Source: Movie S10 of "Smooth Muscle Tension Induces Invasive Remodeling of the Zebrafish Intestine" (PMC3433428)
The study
The authors use living zebrafish larvae to ask how the smooth muscle layer around the intestine affects the neighbouring epithelium. They compare wild type with meltdown (mlt) mutants, which carry a mutation in myh11, the smooth muscle myosin heavy chain gene.

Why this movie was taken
It is one of a set of time-lapse movies of wild type and mlt intestines at 72 and 76 hours post-fertilization (hpf). This one is a 72 hpf mlt larva, anaesthetised and embedded in agarose at 28°C. Green is GFP in smooth muscle cells (sm22a promoter); red is mCherry in the intestinal epithelium (miR194 promoter), which also labels the pronephric duct. Single panel, sagittal confocal view: the intestine appears as two apposed epithelial layers with thin smooth muscle on either side; the red band outside the muscle, at the top, is probably the duct. 67 frames; 1 s of playback is 9 min real time, but the interval per frame is not stated. No scale bar or clock. The frames carry no labels, so genotype and stage rest on the caption and file order.

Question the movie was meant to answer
What, if anything, do the smooth muscle layer and the epithelium do over time in the mutant intestine at this stage?

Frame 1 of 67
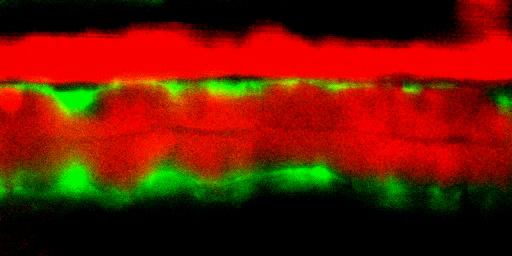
The larval gut is an epithelial tube wrapped in a thin smooth muscle coat. Muscle shortening, driven by myosin on actin, normally squeezes the tube to mix and propel its contents, while the epithelium rests on its basal surface against a basement membrane and the muscle. In mlt larvae, the smooth muscle myosin is altered; other work links this to slow tonic contraction of newly formed muscle and to epithelial cells breaching their basement membrane and invading the surrounding tissue (PMC4892660). The movie tests whether either layer moves or remodels at 72 hpf.

At this moment the epithelium still looks like a coherent tube: its two mCherry-labelled layers meet along a narrow, darker seam, probably their apical surfaces around a nearly closed lumen. The sm22a-GFP muscle is uneven, thin in places and thickened in others. On the duct side, one wedge of muscle presses into the epithelial outline, almost opposite a muscle mound on the ventral side, and the epithelium bulges between such sites. This pairing could mark a local ring of tension, but thick muscle cell bodies or patchy GFP expression would look similar, so one frame cannot show contraction.

Farther along, the duct-side coat is interrupted: between two muscle strands, dim mCherry reaches the muscle line. A round, bright mCherry-labelled body also lies just under the muscle near the wedge. I see no clear epithelial protrusion beyond the muscle, although the bright adjacent duct and blurred ventral edge could hide small ones.

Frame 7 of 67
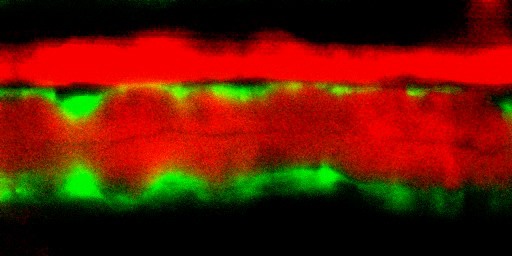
The paired muscle sites hold their shape against the epithelium for most of this interval, with no cycle of shortening and release. This fits sustained tension better than a passing contraction, although brief contractions between frames would be missed. The gut and duct shift together, so most apparent movement is drift of the larva.

The one local change comes at the end: the duct-side muscle wedge becomes rounder, its join to the neighbouring thin strand becomes a sharp step, and the gap between wedge and duct deepens. The muscle may be pulling inward there, but the duct's near end fades and the lumen seam weakens in the same frame, so a slight focal shift could explain it. The opposite mound approaches the wedge little, if at all.

The round, bright mCherry-labelled body near the wedge is gone by frame 2, leaving a dark space in its place that closes by frame 4; another small dark space opens nearby at frame 6. It could be a rounded epithelial cell or a motile cell leaving the plane; its fate is unknown. I see no epithelial cell crossing the muscle.

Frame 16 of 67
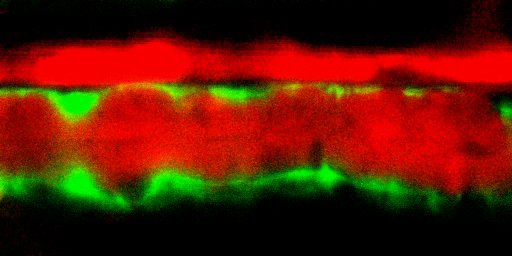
The paired muscle sites remain indented without closing further on each other, so the muscle shows neither progressive constriction nor a resolved contraction cycle. The rounding I described at frame 7 reverses by frame 9, when the duct-side wedge again tapers into its neighbouring strand, so it was not lasting remodelling.

The ventral side changes more. Beyond the second mound, the sm22a-GFP muscle gradually resolves into a thinner, more continuous band, perhaps because its cells are stretching or realigning. Between the two mounds, epithelium fills a pocket reaching the muscle until frame 15; at frame 16 the pocket's base loses mCherry, and a dark slit appears in the epithelium farther along, above the muscle peak. Cells may have pulled back or shifted out of plane there. The duct segment and lumen seam also fade late, so focal drift could contribute. The muscle still lies beneath the pocket, and I see no epithelial cell crossing it.

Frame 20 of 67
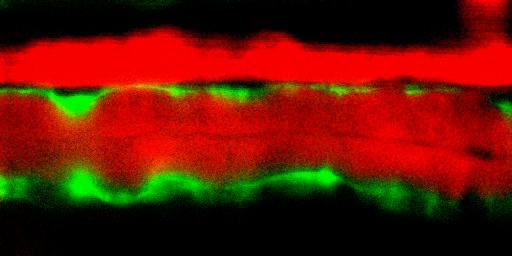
The epithelium stays intact over this interval, and the gaps that opened at its base were temporary. The dark slit above the ventral muscle peak fades at frame 17 and is gone by 18. The pocket between the two mounds partly refills, darkens again at 18, then regains mCherry down to the muscle at 19 and 20. This weakens my frame 16 suggestion that cells had pulled back; small shifts of cells or of the optical plane are more likely.

The midline seam sharpens by frame 20 into a nearly continuous line, ending in a small dark space that is probably an open part of the lumen. The two epithelial layers therefore still meet face to face. The duct fills out over the same frames, so a changing focal plane, not new lumen formation, probably explains the clearer seam.

The paired muscle sites keep nearly the same separation, with no contraction or relaxation cycle. The sm22a-GFP muscle forms a continuous cup beneath the refilled pocket, and no epithelial cell visibly crosses it.

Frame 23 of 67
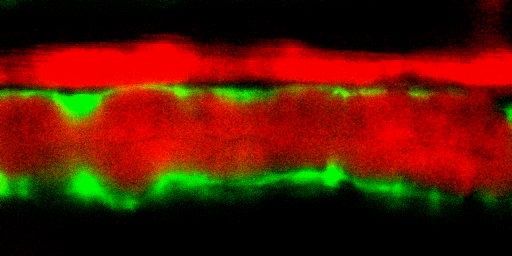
The muscle keeps its fixed indentations: the duct-side wedge and opposite mound move along together with their separation almost unchanged, so the site still shows neither squeeze nor release. With no relaxation so far, sustained tension remains plausible, though a static muscle shape would look the same.

The lumen seam and the small open space at its end fade gradually, nearly disappearing by frame 23. Apical surfaces could be closing together, but the duct thins and its side branch fades over the same frames, so the optical section has more likely moved off the gut's midline. This supports my earlier focal explanation for the seam's sharpening.

The ventral sm22a-GFP muscle now appears as a narrower, crisper strand, and its peak gains a small point toward the epithelium, perhaps a muscle cell edge entering the plane. The cup beneath the pocket loses its clear link to the second mound. That could be a thin spot in the coat, but mCherry does not extend through it, so I see no epithelial breach.

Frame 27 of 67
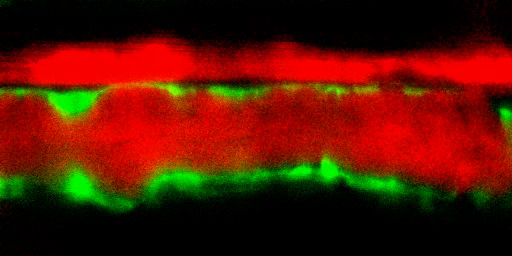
The muscle still neither squeezes nor releases: the duct-side wedge and opposite mound drift together with the gut, and the epithelium between them keeps nearly the same thickness. The longer this goes on without relaxation, the less it resembles a peristaltic wave, though it cannot separate sustained tension from passive shape.

The clearest change is in the ventral sm22a-GFP muscle. From frame 25, its peak separates from the bright stretch beside it, and by frame 27 it stands as a compact, steep block with a dimmer gap between. These could be neighbouring muscle cells shortening or pulling apart, but a small change in optical section would also reveal separate cell bodies. The strand leading toward the second mound becomes broader and more diffuse, so the crisp band I noted at frame 23 was not lasting thinning.

The cup beneath the epithelial pocket again nearly reaches the second mound, weakening my suggestion of a thin spot. The lumen seam stays faint, and no epithelial cell visibly crosses the muscle.

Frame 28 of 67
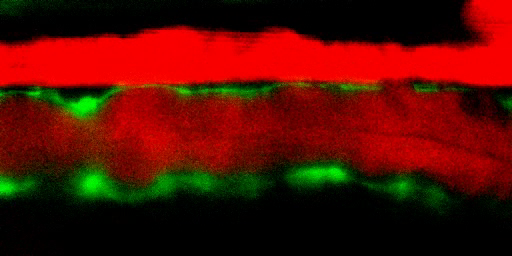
The recording conditions or the focal plane change abruptly here, so most of what differs in this single step is a new view of the same gut rather than remodelling. The sm22a-GFP signal falls by more than a third and the epithelial mCherry by about a quarter, while the duct becomes thick and continuous, its side branch returns, and the seam where the apical surfaces meet reappears in part of the gut. The gut also jumps along its axis. Recording may have been paused and restarted, so an unknown time could have passed.

The new view helps interpret the muscle. The duct-side wedge now appears as a thin sm22a-GFP strand dipping into the epithelium, thickest at its tip, with an unlabelled space between it and the duct. That fits a muscle layer bowed inward better than simply a bulky cell body, although it does not show that the muscle is pulling. With the dimmer, less saturated muscle signal, I cannot tell whether its distance from the opposite mound has changed.

The ventral block I described at frame 27 has rejoined its neighbour, so muscle cells pulling apart now looks unlikely. Dim mCherry still fills the old break in the duct-side muscle, and I see no epithelium spreading outside the coat.

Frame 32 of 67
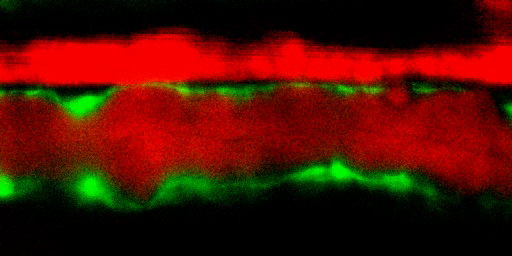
A rounded mCherry-labelled body becomes distinct at the break in the duct-side muscle, making this a candidate for an epithelial cell leaving its layer. It appears at frame 30 with a dark space on one side, and by frame 32 a darker rim separates it from most of the epithelium below. It is about a quarter as wide as the gut is thick. It could be an epithelial cell rounding up and losing neighbour contacts where the coat is open, or a motile cell such as a leukocyte lodged there, carrying mCherry debris. The lumen seam fades and the duct thins over the same frames, so a changing optical section may also simply reveal an existing cell. It stays in the gap, with no visible crossing. The break itself is not new: dim mCherry has reached the muscle line there since the movie began.

Ventrally, the epithelial pocket narrows to a point above a deeper muscle cup, and the sm22a-GFP coat looks more continuous, again possibly from the new plane. The wedge and opposite mound keep their separation, so there is still no squeeze or release.

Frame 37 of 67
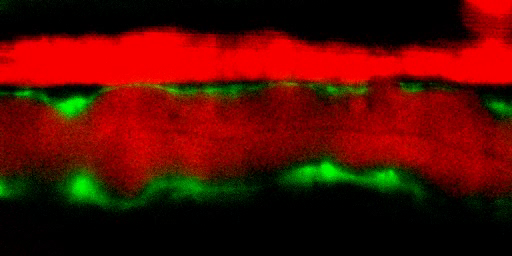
The rounded mCherry-labelled body at the duct-side break changes place, so it behaves more like a motile cell than a fixed part of the epithelium. It is clearest at frame 33, sits up between the sm22a-GFP strands at 34, and at 35 a body of the same size lies about two of its own widths away, under the neighbouring strand, with a dark cleft on the side it would have left. It blurs into the epithelium at 36 while the cleft fills, and shows again at 37 with a dark rim. If this is one cell, it slipped along the basal side of the epithelium rather than out through the coat; two different cells entering the plane would look similar. A leukocyte carrying mCherry debris is a guess that would fit. Dim mCherry again occupies the break between the strands, as it has throughout.

Ventrally, the muscle strand between the second mound and the peak fades, so the more continuous coat I described at frame 32 did not last in this section. Beyond the peak, a second thickening of the coat stands more clearly against the epithelium, which is slightly thinner there than at frame 28 although the duct is again thick. The wedge and opposite mound keep their separation, still without squeeze or release.

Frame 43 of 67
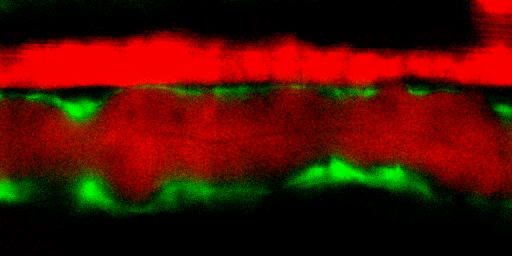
The ventral muscle begins to squeeze the epithelium at the end of this interval. From frame 41 to 43 the muscle peak sharpens and rises, and the epithelium between it and the duct-side coat thins by about an eighth. The thinning is already under way at frame 42, before the duct visibly thins, so a changed optical section does not fully explain it. Circular muscle shortening around the gut would look like this in lengthwise section, the coat thickening and moving inward. The duct thins and part of the lumen seam fades at frame 43, so section still contributes to that last step.

At the break in the duct-side muscle, the epithelium does not visibly advance. The dim mCherry column stays between the sm22a-GFP strands through every frame, including frame 43, when the duct has thinned and dimmed in places. That makes epithelium bulging through an open coat more likely than blur from the duct. It does not spread outside the muscle, so a stable bulge fits as well as an early breach. The rounded body and the dark rim beside it are no longer distinct from frame 38.

The wedge and opposite mound drift together, without squeeze or release.

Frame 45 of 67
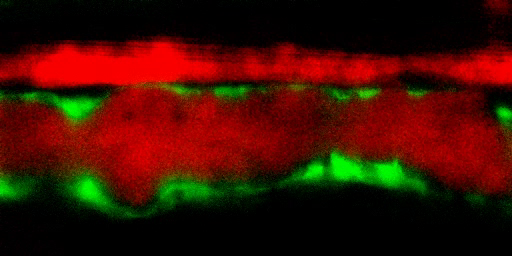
The ventral muscle continues to squeeze: by frame 45 the coat at its peak is thicker than at frame 41, and the epithelium above it is about a quarter thinner. The duct thins and the lumen seam disappears over the same frames, and earlier thin-duct frames also showed a narrower gut here. Even so, the epithelium at frame 45 is thinner than at frame 25, when the duct was equally faint, so a recurring section cannot account for all of it. Muscle shortening is now the better reading, with section adding to it.

The peak also resolves into three steep blocks with dimmer gaps, while a thin strand reappears between it and the second mound. The blocks are probably neighbouring muscle cells or groups of cells, linked by thinner stretches of coat. Their separation resembles frame 27 and may well come from the section. The wedge and opposite mound keep nearly the same distance, so the squeeze is local.

At the break in the duct-side muscle, the dim mCherry column persists although the neighbouring duct dims markedly and a dark space opens beside it. That further favours real epithelium in the gap over duct blur. It does not spread beyond the muscle line, so a stable bulge still fits as well as an early breach.

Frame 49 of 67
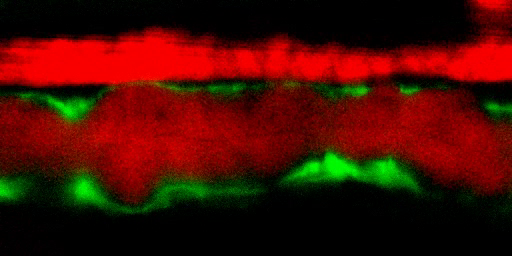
The ventral muscle holds its squeeze instead of releasing it. As the duct steadily thickens and its side branch returns, the three muscle blocks partly merge, with the first joining the middle one by frame 49, yet the epithelium above them stays about a fifth thinner than at frames 36 to 41. The split between blocks therefore follows the optical section, but the indentation does not simply follow it. Persistent narrowing without relaxation fits slow tonic contraction better than a passing peristaltic wave. Local GFP also rises there while it falls in the wedge's mound, as expected if muscle thickens or gathers at this site. The strand linking the peak to the second mound fades, as it did at frame 37.

The duct-side wedge thins from a solid triangle into a bent sm22a-GFP band, and its far arm can now be followed up over the adjoining epithelial bulge. This repeats the frame 28 view and strengthens the case for a continuous coat folded inward. Wedge and mound keep nearly the same separation, so this older fold is stable while the neighbouring site tightens.

The dim mCherry column still fills the break in the duct-side muscle without spreading beyond it.

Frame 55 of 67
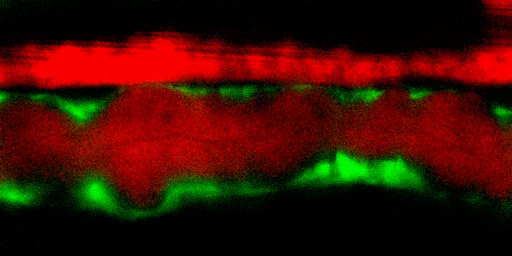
The ventral muscle stays contracted, and the duct-side coat opposite it begins to thicken inward. Through frame 53 the epithelium over the ventral peak recovers only slightly as the duct thickens, then thins again by 55 as the duct thins. The two sm22a-GFP strands beside the duct-side break deepen into the epithelium from about frame 52, facing the ventral block. That pairing would fit a second ring of tension forming here, although part of the final narrowing comes with the section. The older wedge and mound drift together with little change; the wedge's thin far arm can be followed over the epithelial bulge through frame 53 and is harder to trace by 55.

Inside the gut, a brighter mCherry patch appears beside the wedge around frame 50, is clearest at 52 and 53, then disappears as a weaker patch appears in the neck between wedge and mound at 54. One labelled cell or shed material in the lumen could be shifting through the neck, but different cells entering the optical section would look similar.

At frame 55 the ventral peak splits into blocks again and its thin link to the second mound returns. The lumen seam is now clear in the adjoining bulge, so my earlier pairing of split blocks with a faint seam does not always hold. The mCherry column still fills the duct-side break without spreading beyond it.

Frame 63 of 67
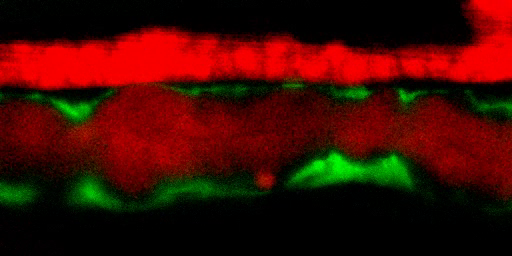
A small, rounded mCherry-labelled body travels along the ventral gut wall, the clearest cell-scale movement so far. It appears in a gap in the ventral muscle beside the mound at frame 56, lies on the mound's inner face at 57, and is in the epithelial pocket at 58. It creeps there by less than half its own width per frame until 61, reaches the thin muscle strand at 62, and by 63 lies near the gap before the ventral peak. It thus makes a long step of about three body widths, a pause, then another of about four, keeping between epithelium and muscle. Intermittent migration would fit, if this is one body. A leukocyte carrying mCherry debris is a guess, probably better than an epithelial cell; separate cells crossing the plane remain possible. The patch at frames 50 to 54 may be the same body.

The muscle meanwhile tightens at the second site. The epithelium over the ventral peak is thinnest at frame 57 and partly recovers by 63 as the blocks merge and the duct thickens, so the section accounts for that swing. The duct-side strand on the far side of the break behaves differently: from frame 60 it folds into a clear V pointing at the ventral block, and the V remains as the duct thickens. The coat is therefore indenting from both sides, as a ring of shortening muscle would. The original wedge and mound keep their separation, and mCherry in the break does not spread.

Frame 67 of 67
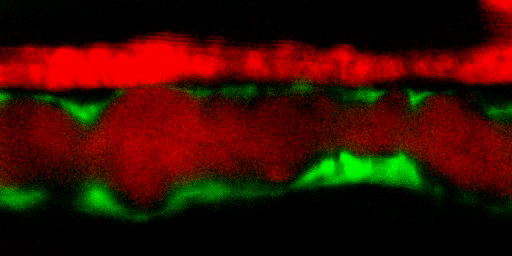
The second constriction holds to the end. The ventral sm22a-GFP muscle stays a thick, raised block, the duct-side strand facing its far part keeps its V-shaped fold, and the epithelium between them is about a third thinner than at frame 28. At 67 a cleft reappears between the first two ventral blocks as the duct thins, consistent with a changed section, but the V and the block persist through both thick- and thin-duct frames. No relaxation is visible, so slow tonic contraction is the best explanation, although shape and GFP do not measure force.

The rounded mCherry-labelled body has stopped travelling: through frame 66 it stays on the epithelial side of the thin muscle strand, just before the ventral peak. It brightens at 64, so the dimming I noted at 63 was not lasting, then fades to a faint patch continuous with the epithelium by 67. A paused leukocyte sinking out of plane would fit, as would a rounded epithelial cell or shed fragment. The muscle runs beneath it, so I see no crossing.

Dim mCherry in the duct-side break reaches faintly toward the duct at 67 but is weaker relative to the epithelium than at frames 45 to 60, and does not spread outside the muscle. The original wedge and mound end the movie still paired, without having closed on each other. The gut is thus not stably indented throughout: it gains a second narrowing, with no proven invasion.

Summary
The gut epithelium sits inside a smooth muscle coat whose myosin-driven tension sets the tube's shape. The paired duct-side wedge and ventral mound are indented from frame 1 and never close further or cycle through squeeze and release.

Farther along, a second constriction forms. Up to frame 27 the gut there shows no lasting narrowing. From about frame 42 the ventral muscle thickens, rises and gains GFP signal, even as GFP elsewhere fades. The epithelium above it ends up about a quarter to a third thinner than at frame 28. From frame 52 the duct-side strands opposite deepen, and by 60 to 67 one folds into a lasting V. Between the sites the epithelium bulges and the ventral pocket deepens, so the gut becomes more lobed. The section also drifts back and forth about every 12 frames, which makes the muscle blocks appear and merge and the narrowing swing, but the long-term narrowing remains when frames with similar duct thickness are compared.

A break in the duct-side muscle holds dim mCherry from frame 1 and never spreads outside. Rounded mCherry-labelled bodies shift at the break (frames 30–37) and along the ventral wall (56–66). Exact times are unknown because the frame interval is not stated, and recording conditions change at frame 28, where time may be missing.

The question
The movie largely answers it. The smooth muscle contracts slowly and does not visibly relax, and the epithelium is passively reshaped: thinner at the constriction, bulging beside it, still coherent (compare frames 28, 41, 49 and 67). This fits the slow tonic contraction of newly formed muscle reported for mlt larvae, which precedes invasion (PMC4892660). In the study's 72 hpf wild-type movie the coat stays flat and the gut does not narrow over 80 frames; in its 76 hpf mlt movie muscle pinches the gut into lobes, the direction this larva is heading. These are single larvae, so they support but do not prove that the mutation is the cause. Tension itself was not measured, contractions between frames would be missed, and no invasion is proven.

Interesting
First, the new constriction lies across the duct-side break. Contracting muscle might press epithelium toward an unsupported site, yet mCherry in the break does not advance and is dimmer late on. The narrowing is fairly certain; any link to invasion is a guess. Laser-cutting the ventral muscle or inhibiting myosin should relax the indentation if tension drives it.

Second, the rounded bodies move in long steps separated by pauses (34–35 at the break; 57–58 and 62–63 ventrally), keeping to the basal side of the epithelium. They could be leukocytes carrying epithelial debris, extruded epithelial cells or fragments. Movement is moderately certain; identity is not. A macrophage or neutrophil reporter with fast volumetric imaging would test this.

Third, the wedge is sometimes a thin, bent band with space behind it (frames 28, 49), and the late V looks similar at a younger stage. Both suggest an inward-folded coat rather than a bulky cell. I am fairly confident of the folds, not their cause. Membrane-labelled muscle and a laminin stain would show whether muscle and basement membrane fold together.

